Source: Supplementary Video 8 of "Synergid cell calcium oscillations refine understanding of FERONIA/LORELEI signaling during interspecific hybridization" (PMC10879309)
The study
The authors image calcium in synergid cells, the two cells flanking the egg in the ovule, as pollen tubes of the same species, other species or a myb triple mutant arrive. They test the role of the synergid receptor kinase FERONIA and its co-receptor LORELEI.

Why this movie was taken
It is one of ten replicates of lorelei (lre) mutant Arabidopsis thaliana females crossed with wild-type Olimarabidopsis pumila pollen. Synergids express the FRET calcium sensor Yellow Cameleon 3.6 (pMYB98:YC3.60); a higher YFP/CFP ratio means more calcium. Pollen tubes carry red LAT52:dsRed. Single panel of a dissected pistil, confocal. The speckled, colour-mapped oval is probably the hand-drawn synergid region showing the ratio; the colour scale and the purple-blue background are not explained. Frames were taken every 10 s, starting before contact and continuing for 1 h after it. No clock or scale bar is printed.

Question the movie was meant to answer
How, if at all, do synergid calcium and the pollen tube change over time when a tube of another species meets synergids lacking LORELEI?

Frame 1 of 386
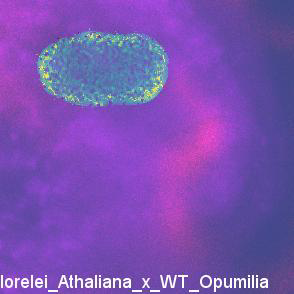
The synergids, two cells flanking the egg at the ovule's micropyle, are still at rest as an *O. pumila* pollen tube approaches. Synergids normally secrete peptides that lure the tube in, then sense its arrival through FERONIA and LORELEI, a GPI-anchored protein that helps FERONIA reach the filiform apparatus and acts as its co-receptor. In *A. thaliana* crosses, arrival sets off synergid calcium oscillations, and the tube then stops, bursts and releases its sperm. In *lre* mutants, many tubes fail to burst and keep growing inside the ovule. This ovule lacks LORELEI and meets a foreign tube, so the experiment asks whether any calcium response remains and what the tube does.

YC3.60 reports a fairly even, apparently low ratio through the synergid interior, consistent with resting calcium, although without a scale this is only relative. The high-ratio specks around the rim are probably noise where both sensor signals are dim, rather than calcium hotspots. The dsRed-filled tube bends beside the ovule, and a fainter stretch reaches toward the nearer end of the synergids, probably the micropylar end. The tube is blurred, probably out of focus, so its tip cannot be placed, but no distinct dsRed lies within the synergid region, which fits a stage before contact.

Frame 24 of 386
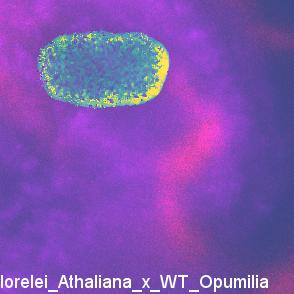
The synergids show no cell-wide calcium response over these nearly four minutes, but the end facing the tube, probably the micropylar end, begins to pulse. YC3.60 ratio first rises in a small patch at one corner of this pole, then saturates in a band along its rim, falls back 40 s later and rises again within another 30 s. The cytoplasm just inside rises only slightly, while mid-cell and the far half stay even.

In wild-type *A. thaliana*, synergid calcium oscillations start when the tube tip touches the cell (PMC4160995), and in this study's wild-type self-cross movie the pulses also form a rim-hugging crescent at the tube-side pole. The shape here is therefore what a small local calcium pulse near the filiform apparatus would look like. The surrounding tissue and tube hold still, which makes a movement artefact less likely, though the ratio is noisy at the rim and one pole pulse does not prove signalling.

The *O. pumila* tube keeps its course, with no clear tip advance or burst. Contact remains unproven.

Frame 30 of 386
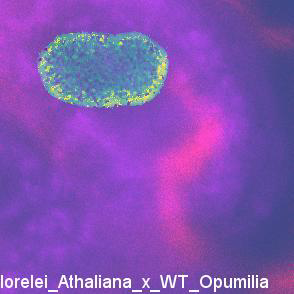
The synergids pulse twice more at the end facing the tube within this minute, without a cell-wide response. The YC3.60 rim band is already present, broadens into a saturated crescent that runs along one flank, shrinks to a patch 10 s later, saturates again 10 s after that and is nearly gone by the end. The wider pulse lifts the ratio modestly in the cytoplasm just inside the pole, while mid-cell barely changes and the far half stays even.

The rises keep returning to the same pole, as expected of brief calcium entry near the filiform apparatus, and each lasts only 10 to 20 s. The tissue around the cells does not jump when they appear, so a shift between the YFP and CFP exposures is not the best explanation, although the dim rim still flickers.

The *O. pumila* tube holds the same path and stays intact. Its stretch nearest the synergids looks clearer, but other dsRed-labelled tubes brighten too, which suggests focus rather than growth. Contact is unproven.

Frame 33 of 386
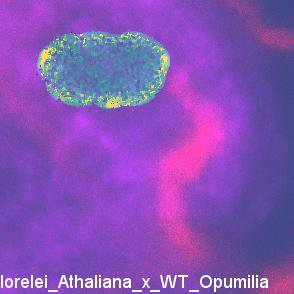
The synergids have a lull over these 30 s, with no cell-wide calcium response and no strong pulse at the end facing the tube. The YC3.60 rim patch there strengthens for 20 s and then shrinks, while small patches appear at the opposite end and along one flank. These scattered patches are not anchored to one pole and leave the cytoplasm between them unchanged, so they are probably noise where the sensor is dim rather than a signal crossing the cells.

The *O. pumila* tube remains intact and on the same course. Its narrow stretch now seems to end close to the synergids' near pole, but dsRed-labelled tubes elsewhere sharpen too, so focus is likelier than growth. This may be the tip or only the part in focus, so contact, and any effect of losing LORELEI, remains undecided.

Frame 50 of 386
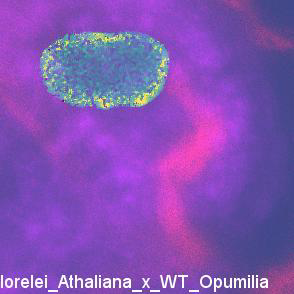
The synergids pulse twice more at the end facing the tube across these nearly three minutes, still without a cell-wide calcium response. A YC3.60 band saturates the pole rim for about 20 s, fades, and returns about 50 s after it began for another 20 s before breaking into small patches. The ratio rises slightly in the cytoplasm just inside, while the far half stays even.

Smaller patches come and go elsewhere on the rim and are probably noise, but the broad bands keep choosing the tube side. Repeated calcium entry near the filiform apparatus explains that bias well. A tissue jolt would not, because the surrounding tissue stays in place during the rises. Bleed-through of dsRed into the dim sensor edge is also unlikely to cause them, as the tube changes slowly and the bands switch within 10 to 20 s.

The *O. pumila* tube stays intact, with no burst. Its stretch beside the synergids brightens and then dims again along with other dsRed-labelled tubes, which points to focus, so growth and contact remain unproven.

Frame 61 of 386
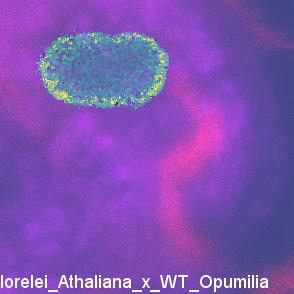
The synergids pulse twice more, about 75 s apart, without a cell-wide calcium response in these nearly two minutes. Each YC3.60 rise lasts about 20 s or less, covers the end facing the tube and runs on as patches along one flank; the second also shows a patch near the far end. The ratio climbs modestly in the cytoplasm just inside the pole both times, while mid-cell changes little.

The rise inside the pole favours calcium entering near the filiform apparatus over a signal confined to the rim. The patches on the flank and far end do not lift their neighbouring cytoplasm, so they may be no more than noise in the dim sensor edge. The gap between these two pulses resembles one cycle of a wild-type oscillation, but two pulses do not make a rhythm.

The *O. pumila* tube stays intact on the same course. Its reach along the near pole has not extended, and contact remains unproven.

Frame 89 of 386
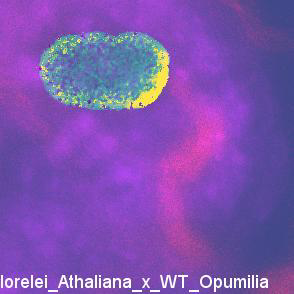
The synergids rest for about four of these nearly five minutes, then pulse strongly at the end facing the tube. Early on, YC3.60 shows only rim patches on a flank and at the far end, which settle without affecting the cytoplasm. Later the ratio saturates at one corner of the near pole, and 30 s after that a solid crescent, thicker than the earlier bands, covers most of the pole. The cytoplasm just inside rises clearly this time, fading to a slight rise at mid-cell and none in the far half.

A rise graded inward from this pole is what calcium entry near the filiform apparatus would produce. The far rim does not fall in the same frame and the surrounding tissue stays in place, so a shift between the YFP and CFP exposures does not explain it well.

The *O. pumila* tube stays intact on the same course, its faint stretch still ending near this pole without clear advance. Contact remains unproven.

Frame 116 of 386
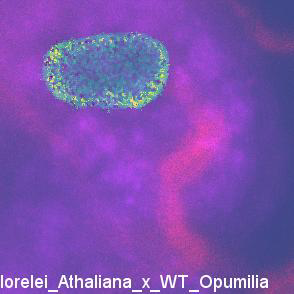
The synergids pulse several more times at the end facing the tube, then quieten, over these four and a half minutes. The saturated YC3.60 crescent lasts about 20 s more and fades, a new one forms 30 s after its peak, and a third follows 70 s later. After a lull, a weaker band appears near the end. The ratio rises modestly inside the pole during the strong pulses, and no pulse crosses to the far half.

These are separate brief pulses rather than one lingering band, which fits repeated local calcium entry near the filiform apparatus. Their spacing is uneven. Between pulses, the interior ratio has started to sink slightly below its early level, which may be sensor bleaching.

The *O. pumila* tube remains intact, its near stretch ending beside the synergids' pole without clear advance. With an hour recorded after contact, contact should fall around frame 26, about 15 minutes ago, although the frames do not show it. If so, these synergids have met the tube with only local pulses, but one ovule cannot separate a need for LORELEI from species mismatch.

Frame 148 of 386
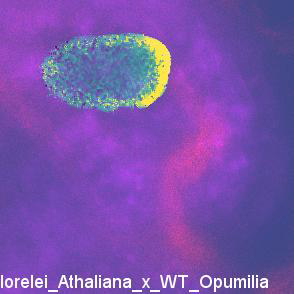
The synergids pulse three times at the end facing the tube in these five minutes, each time without a cell-wide response. A broad YC3.60 band rings the pole after about 100 s, a smaller patch follows at one corner 80 to 90 s later, and a thick saturated crescent builds within 20 s at the end. During the first and last pulses the ratio also rises in the cytoplasm just inside the pole, fading toward mid-cell while the far half stays low.

A rise graded inward from this pole is what calcium entering near the filiform apparatus would produce, and it repeats at one place while the tissue stays still. This makes a local response without LORELEI likelier than a tissue jolt. The slight bulge of the sensor outline at the pole probably reflects brighter YFP there, since more of the dim edge becomes measurable when the sensor binds calcium.

The *O. pumila* tube keeps its course, with no spilled dsRed and no clear advance. Its tip still cannot be placed with confidence.

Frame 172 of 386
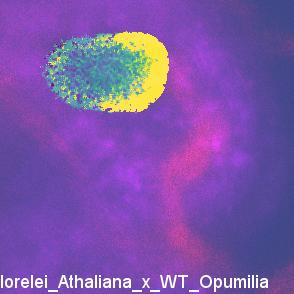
The synergids undergo their largest calcium change so far just as the *O. pumila* tube appears to push further along their near pole. The YC3.60 crescent seen last time fades within 20 s and the cells stay close to rest for about three minutes, apart from small patches. The pole then pulses, partly fades for 10 s, and surges: the ratio saturates across the near pole and along both flanks, rises clearly to mid-cell and only faintly beyond it.

Over the last two minutes, the end of the tube's dsRed beside the pole creeps forward along it while the rest of the tube does not brighten, so this is probably tip growth or a shift of the tip rather than focus. The pole's outline starts to flatten where the tube lies.

This order suggests that closer contact triggered the surge, and the inward gradient fits calcium entering near the filiform apparatus. The surrounding tissue barely moves, so an imaging jolt is unlikely. The trigger is inferred from timing alone, and the tube shows no burst.

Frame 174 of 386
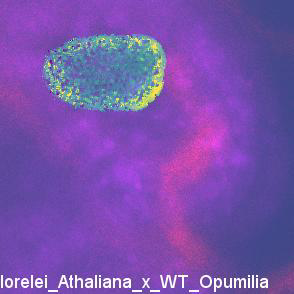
The synergids return to near rest within 20 s, so their largest YC3.60 surge ends without becoming a cell-wide calcium response. After 10 s the ratio is still saturated at the pole and along one flank and raised to mid-cell; 10 s later only rim patches and a slight rise in the cytoplasm remain. The far end never rises strongly in turn, so the calcium signal decays from its source rather than travelling on.

Calcium pumps and exchangers could probably clear a brief local influx this fast, and pulses in this study's wild-type movies also fall within 10 to 30 s. The tissue does not jump as the crescent retreats, so loss of the signal is better read as calcium falling than as a focus shift.

The *O. pumila* tube stays intact with no burst. Its dsRed now lies further along the near pole than a few minutes ago, and the pole is beginning to flatten beside it.

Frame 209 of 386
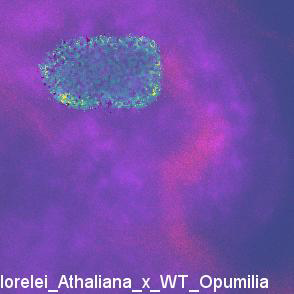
The synergids enter their busiest spell, pulsing at least six times at the end facing the tube in under six minutes before a quiet final frame. YC3.60 crescents form 10 s in, again 40 and 60 s in, and about 80 s after that. After a lull of roughly two and a half minutes, three more come 20 s apart, mostly at one corner of the pole. The ratio rises modestly in the cytoplasm just inside each strong crescent, and none crosses to the far half.

The burst of activity follows the tube's advance along this pole, so contact probably drives it. The spacing is uneven, from about 20 s to two and a half minutes, unlike a regular oscillation.

The *O. pumila* tube stays intact, probably about 30 minutes after contact. Its dsRed now runs further along the pole and then stops advancing. The pole flattens against it and its edge sits slightly back from its earlier position, as if pressed by the tube, although sensor loss at the edge could add to this. No burst or overgrowth into the synergids is visible.

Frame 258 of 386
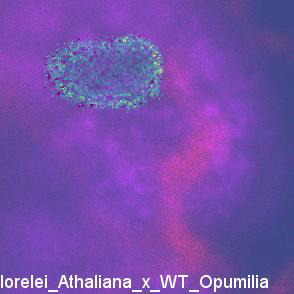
The synergids keep pulsing at the end facing the tube for another eight minutes, to probably about 39 minutes after contact, without a cell-wide response. YC3.60 rises strongly 60 s in, chiefly at one corner of the pole, and again just over six minutes in across most of it. At least three weaker rises fall between them, spaced from 40 s to just over two minutes. The cytoplasm inside the pole rises with them, mid-cell hardly changes, and the far half stays low. Local calcium entry therefore continues without LORELEI but shows no stable period.

Between pulses, the ratio throughout the interior sinks steadily and becomes grainier, and the speckled margin reaches deeper at the far end. Sensor bleaching explains this better than a real fall in resting calcium, but the movie cannot separate them. A collapsing synergid would probably lose its sensor abruptly, and that is not visible.

The *O. pumila* tube stays intact, its end still beside the flattened pole without further advance. Neither sperm discharge nor overgrowth is evident.

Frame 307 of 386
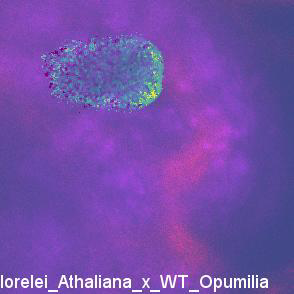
The synergids pulse less often and more weakly over these eight minutes, ending with another YC3.60 rise at the end facing the tube, probably about 47 minutes after contact. A clear crescent forms after about three minutes and another 60 s later. Each lifts the ratio in the cytoplasm just inside the pole but not across the cells. A fainter crescent follows in the final frame, strongest at one corner.

These late rises keep the place and shape of the earlier pulses, so local calcium entry without LORELEI probably continues. The far end carries more of the lowest-ratio specks throughout this interval, in quiet frames as well as during pulses, so they come from dim sensor and not from the pulse. The resting ratio of the whole interior goes on falling slowly. Long, uneven gaps still argue against a sustained oscillation.

The *O. pumila* tube stays intact, its dsRed not spilled. Its end holds its place beside the pole, and neither bursting nor overgrowth is visible.

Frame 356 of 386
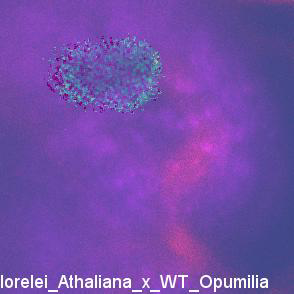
The synergids go through their quietest eight minutes since the tube advanced, with only faint rises at the end facing the tube, ending near rest probably about 55 minutes after contact. Weak YC3.60 crescents form there about two, four and nearly seven minutes in, and each clears. The ratio just inside rises slightly at most, and no rise crosses to the far half.

The gaps of two to three minutes are too few and the rises too weak to call an oscillation. They may be fading calcium pulses near the filiform apparatus, or the sensor may now report them less well: the interior ratio has continued to fall, the far end is filled with the lowest-ratio specks even between crescents, and the measurable sensor area has shrunk. Bleaching could therefore mask part of the response.

The *O. pumila* tube stays intact on the same course, with its end still beside the near pole and dimmer than before. Neither bursting nor overgrowth is visible.

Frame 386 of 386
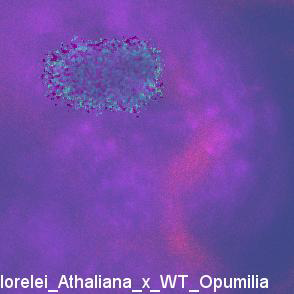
The synergids fire one more strong local pulse and two weaker ones at the end facing the tube before finishing near rest, probably about an hour after contact. The YC3.60 ratio jumps across the whole pole within 10 s, rises clearly in the cytoplasm inside it and slightly toward mid-cell, and is gone 10 s later. Weaker crescents follow about 70 and 140 s afterwards. The far half stays low each time, so the cells end without a cell-wide calcium response or a regular oscillation.

A pulse this strong so late shows that both the sensor and this pole's capacity to respond survive, so the quiet spell before it was not simply a dead cell or a bleached reporter. The resting ratio is nevertheless at its lowest.

The *O. pumila* tube stays intact, with no visible burst or overgrowth, its end still beside the pole. The outcome suits weakened, local signalling without LORELEI, but one ovule cannot show how much of that is species mismatch.

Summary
Synergids lure the pollen tube to the ovule's micropyle and sense its arrival through FERONIA and LORELEI. In *A. thaliana*, contact sets off synergid calcium oscillations that depend on FERONIA and LORELEI activity and last until the tube bursts (PMC4160995). In this *lre* ovule facing an *O. pumila* tube, the synergids gave repeated brief YC3.60 pulses at the end facing the tube, probably the micropylar end, but no cell-wide response. Pulses of 10 to 30 s appeared from the first few minutes, came close together between about 28 and 36 minutes, continued to about 47 minutes, faded, and returned strongly once at about 61 minutes. The largest, at 28.5 minutes, reached mid-cell and was nearly gone 20 s later. In the two minutes before it, the tube's end crept along the pole, and the pole then flattened beside it. The tube stayed intact, without visible bursting or overgrowth into the synergids. Contact was never seen directly, but should fall near 4 minutes if an hour was recorded after it. Between pulses the ratio sank slowly through the hour.

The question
The movie answers this partly. Without LORELEI the synergids still showed local calcium-like pulses at the tube-facing pole, clearest in frames 148, 172, 189, 215 and 370, but these were uneven in timing and stayed in the near half. Pulses in the study's wild-type movies begin as similar crescents, and here the surrounding tissue does not move during the rises, so movement between the YFP and CFP exposures is an unlikely cause. In the study's wild-type × *O. pumila* movie the pole pulses strongly about every 40 to 100 s for most of the first 40 minutes. Here the pulses were fewer and less regular, which fits weakened signalling without LORELEI. One ovule per cross is shown, so natural variation could explain the difference. The *O. pumila* tube advanced a short way along the pole, then held its place and did not burst.

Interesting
First, calcium-like pulses persist at the near pole without LORELEI but lack a stable period and do not spread. Residual FERONIA signalling, or a response to touch, could drive them. I am fairly confident of the pulses, not of their cause. A *fer lre* double mutant, and unpollinated *lre* ovules imaged with a calcium-insensitive sensor as control, would test this.

Second, the tube's end moved forward along the pole between about 27 and 29 minutes, the largest surge came during this move, and the pole flattened and drew back slightly afterwards. The tube may press on the synergids and trigger calcium entry. The dsRed gain is local and the tissue did not drift, so I am moderately confident of the advance; the causal link rests on timing alone. A membrane marker imaged in three dimensions, with touch by a fine probe, would test it.

Third, the interior ratio falls by about a fifth of the displayed scale over the hour and grows grainier. Bleaching is likeliest, and the study's *lre* self-cross movie falls in the same way; a real drop in resting calcium is possible. I am confident of the fall, not its cause. Imaging unpollinated ovules under the same light, with a viability dye, would separate these.

